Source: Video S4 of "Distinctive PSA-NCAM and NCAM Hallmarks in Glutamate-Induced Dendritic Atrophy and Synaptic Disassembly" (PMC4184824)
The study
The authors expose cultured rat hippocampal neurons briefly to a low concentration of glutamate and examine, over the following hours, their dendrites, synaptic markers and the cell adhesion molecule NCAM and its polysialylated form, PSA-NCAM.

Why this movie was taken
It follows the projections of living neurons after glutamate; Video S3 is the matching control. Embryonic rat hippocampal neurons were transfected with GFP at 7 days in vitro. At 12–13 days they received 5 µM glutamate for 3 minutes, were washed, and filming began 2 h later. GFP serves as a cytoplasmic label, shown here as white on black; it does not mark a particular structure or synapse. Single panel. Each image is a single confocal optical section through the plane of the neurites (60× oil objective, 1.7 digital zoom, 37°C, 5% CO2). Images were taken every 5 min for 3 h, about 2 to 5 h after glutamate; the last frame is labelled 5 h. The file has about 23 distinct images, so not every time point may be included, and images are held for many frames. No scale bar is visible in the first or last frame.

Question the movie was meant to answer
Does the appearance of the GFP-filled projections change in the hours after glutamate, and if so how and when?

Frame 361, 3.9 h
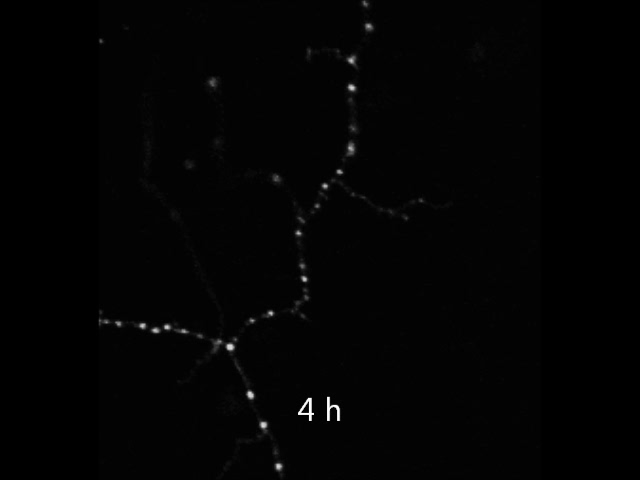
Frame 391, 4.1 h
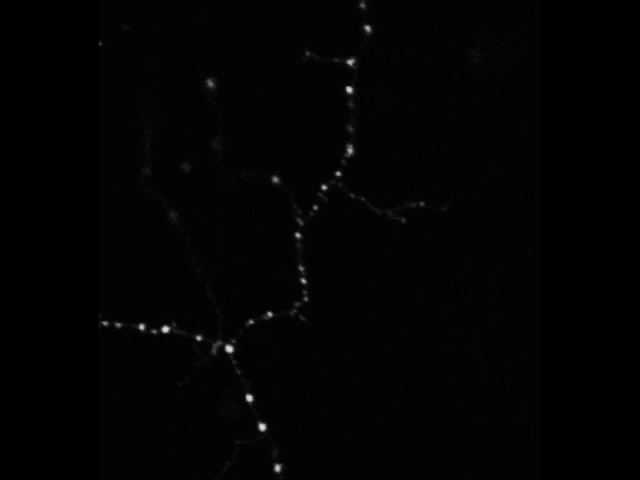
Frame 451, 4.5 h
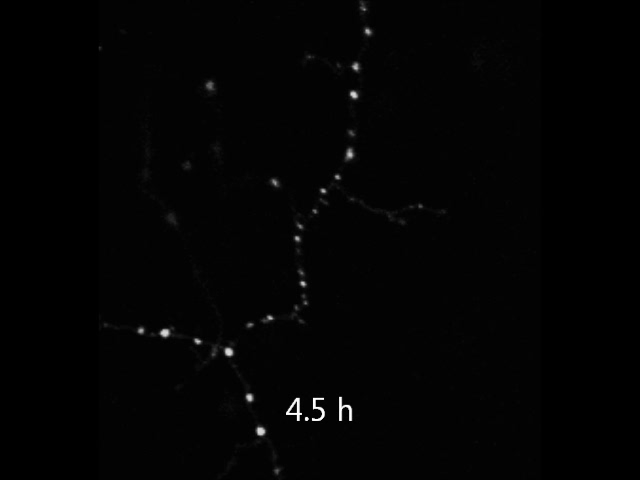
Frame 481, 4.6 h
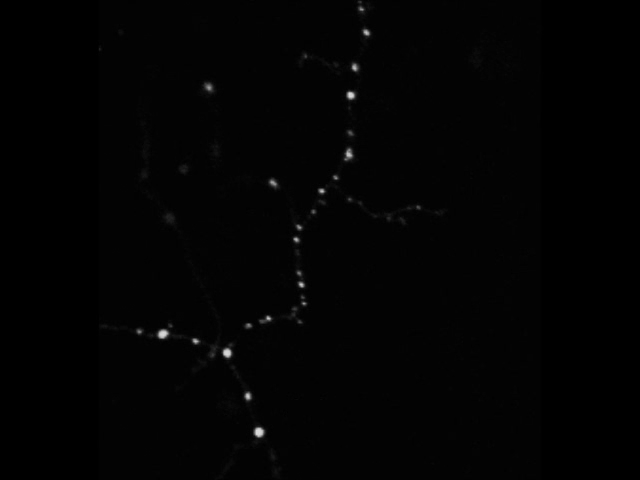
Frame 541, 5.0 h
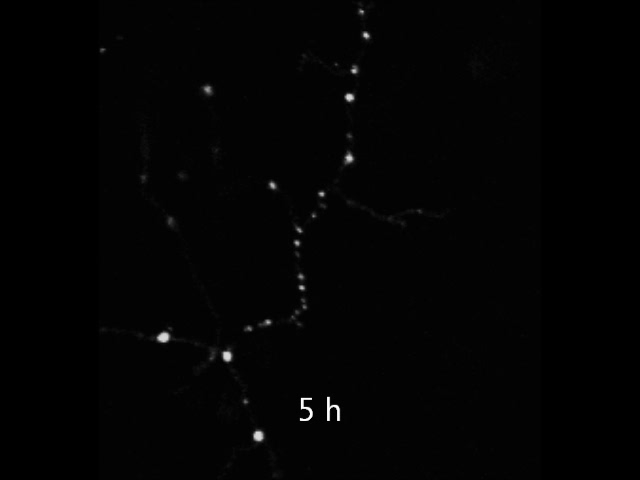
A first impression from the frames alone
Beads coarsen by neighbour-to-neighbour exchange, including a middle bead that empties between two growing ones. Frames: from about 4.1 h varicosities shrink in place while an adjacent one enlarges. On the lower arm the middle bead dwindles to a dot while the junction bead and the outer bead grow; on the left arm beads on both sides of the dominant one disappear. The earlier notes found arm-total GFP nearly conserved. Established: a tension-driven pearled tube can coarsen because small beads have higher internal pressure. Inference: the beaded neurite behaves as a connected hydraulic system, so bead number falls without recovery and bead counts at one fixed time would misrank severity. This slow second phase over about an hour is not explained by the background.

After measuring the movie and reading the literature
Glutamate-injured neurite: few beads grow as neighbours empty
In one filmed neurite, after glutamate broke it into strings of beads, nine beads lost more than half their glow over about an hour while a few beads near them grew, mostly on two of three branches, but the movie does not show whether contents really passed between them or why.

This is one neurite in one movie, and exchange between beads was not measured directly. Bleaching one bead, z-stacks or faster imaging would be needed; the file has one section about every 10 min.

Within it, the first reader's observation holds. After the neurite turns into a string of beads by about 3.3 h, the step the paper reports, the beads keep changing. Between 4 and 5 h, 9 of 28 beads lose more than half their signal: 5 of 7 on the left arm, 2 of 3 on the lower, only 2 of 18 on the upper. On the lower arm the outer bead O empties first, then the middle bead M falls from 10347 to 2419 while its neighbours L and J grow. On the left arm one bead triples, and another gains and then empties.

Blur does not explain it well: losing beads shrink in diameter as they dim while nearby beads enlarge. The control shaft stays continuous. Yet the control's total signal drifts upward with focus, so single-section sums are imprecise.

Do neighbours exchange contents? Evidence is mixed. From 4.5 to 5.0 h M's loss (7511) is close to the gain of L and J (7410). Ten-minute changes of neighbours are opposed on the left arm (p=0.002). Against this, the hour-long test on the same arm is null (p=0.44), the upper arm is null (p=0.17), the earlier period is null, O's loss and one left bead's loss are not matched, and two arms lose 16-17% overall. The bridge between M and L is faint by 5 h. I put transfer on the two arms at about 65%.

The cause is untested. If small beads simply had higher pressure, size should decide fate; on the left arm it does not, on the upper arm only weakly, and just 14 of 27 neighbouring pairs diverge. Clipping may hide a rule. Independent swelling and recovery, with freely diffusing GFP following volume, remains a serious rival, and early satellites do merge.

The paper's Fig 4, the only figure of this experiment, shows mainly the stable upper arm and crops out the coarsening beads. The nearest paper opened describes spheroids that shrink without relation to size; the paired emptying and growth is what is left as new. A possible precedent on live-cell pearling could not be opened. I rate this a new case of a known kind.

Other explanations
The percentages overlap because processes may combine.
1. Independent volume change: some beads swell, others recover, and diffusing GFP follows volume (about 30%). For: the null hour-long neighbour test and the missing size rule. Against: the left-arm 10-min anticorrelation and the M balance. Not excluded.
2. Migration and coalescence (about 25% as part of the process). For: satellites beside M, L and D join them early, and the left bead at 47 px may have merged between 4.0 and 4.17 h. Against for M: it fades about 48 px from J and 37 px from L.
3. Focus or drift as the main cause (about 7%). For: the control's signal varies with focus. Against: losing beads shrink rather than blur while nearby beads enlarge.
4. Bleaching or leakage: may explain part of the 16-17% loss; cannot make beads grow.
5. Drainage out of frame from O or the left edge: plausible, and would explain unmatched losses.

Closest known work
Nearest opened: PMC11581001 (passages). Degenerating axon spheroids shrink, break down or vanish, with no obvious relation of fate to size. Same: single beads shrink away, and size does not decide. Differs: injured axons, in vitro only 5.5% shrink, no neighbour gain in the passages read. Left as new here: in one glutamate-treated neurite, emptying beads beside growing ones, on two arms and hardly on the third.
PMC11706780 (passages): axon pearling set by membrane mechanics and osmolarity; fixed nanoscopic morphology, no coarsening in the passages read.
PMC12502544 (passages): lasting NMDA-induced dendritic beading, reduced by hyperosmotic treatment; no exchange in the passages read.
PMC8534012 (passages): swellings enlarge or are transported before degeneration; no paired emptying in the passages read.
PMC8785443 (passages): compression-induced varicosities.
PMC13627768 (passages): mitochondrial pearling review; no neurite-bead coarsening in the passages returned.
PMC4026785 (reversible membrane pearling after actin-cortex loss): not in the open collection, unread, a possible precedent.

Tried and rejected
Size rule: end-to-end size versus change over pooled beads rho 0.04, p=0.82; relative size rho 0.17, p=0.38; per interval null on the left arm, weak on the upper. Size divergence of adjacent pairs 4 of 7 left, 1 of 2 lower, 9 of 18 upper. Hour-long neighbour test: left p=0.44 (null); upper p=0.009, not supported by the interval permutation (p=0.17), so no exchange is claimed there. The 3.33-4.0 h neighbour test was null. The first lower-arm table merged L and O; separated in a check. Its three-basin tests are uninformative.
Exact conservation rejected: arm totals fall 16-17% and the area^1.5 volume estimate for J+M+L+O rose 14%, 1123 to 1284. Upper 278 px bead dropped as a second "middle bead" because its timing fails. Whole-image totals not used (labels inflate them). Control peak counts (12-18) pick up texture and other neurites; CV used instead. Literature searches on coarsening in neurites returned nothing relevant, which is weak evidence.

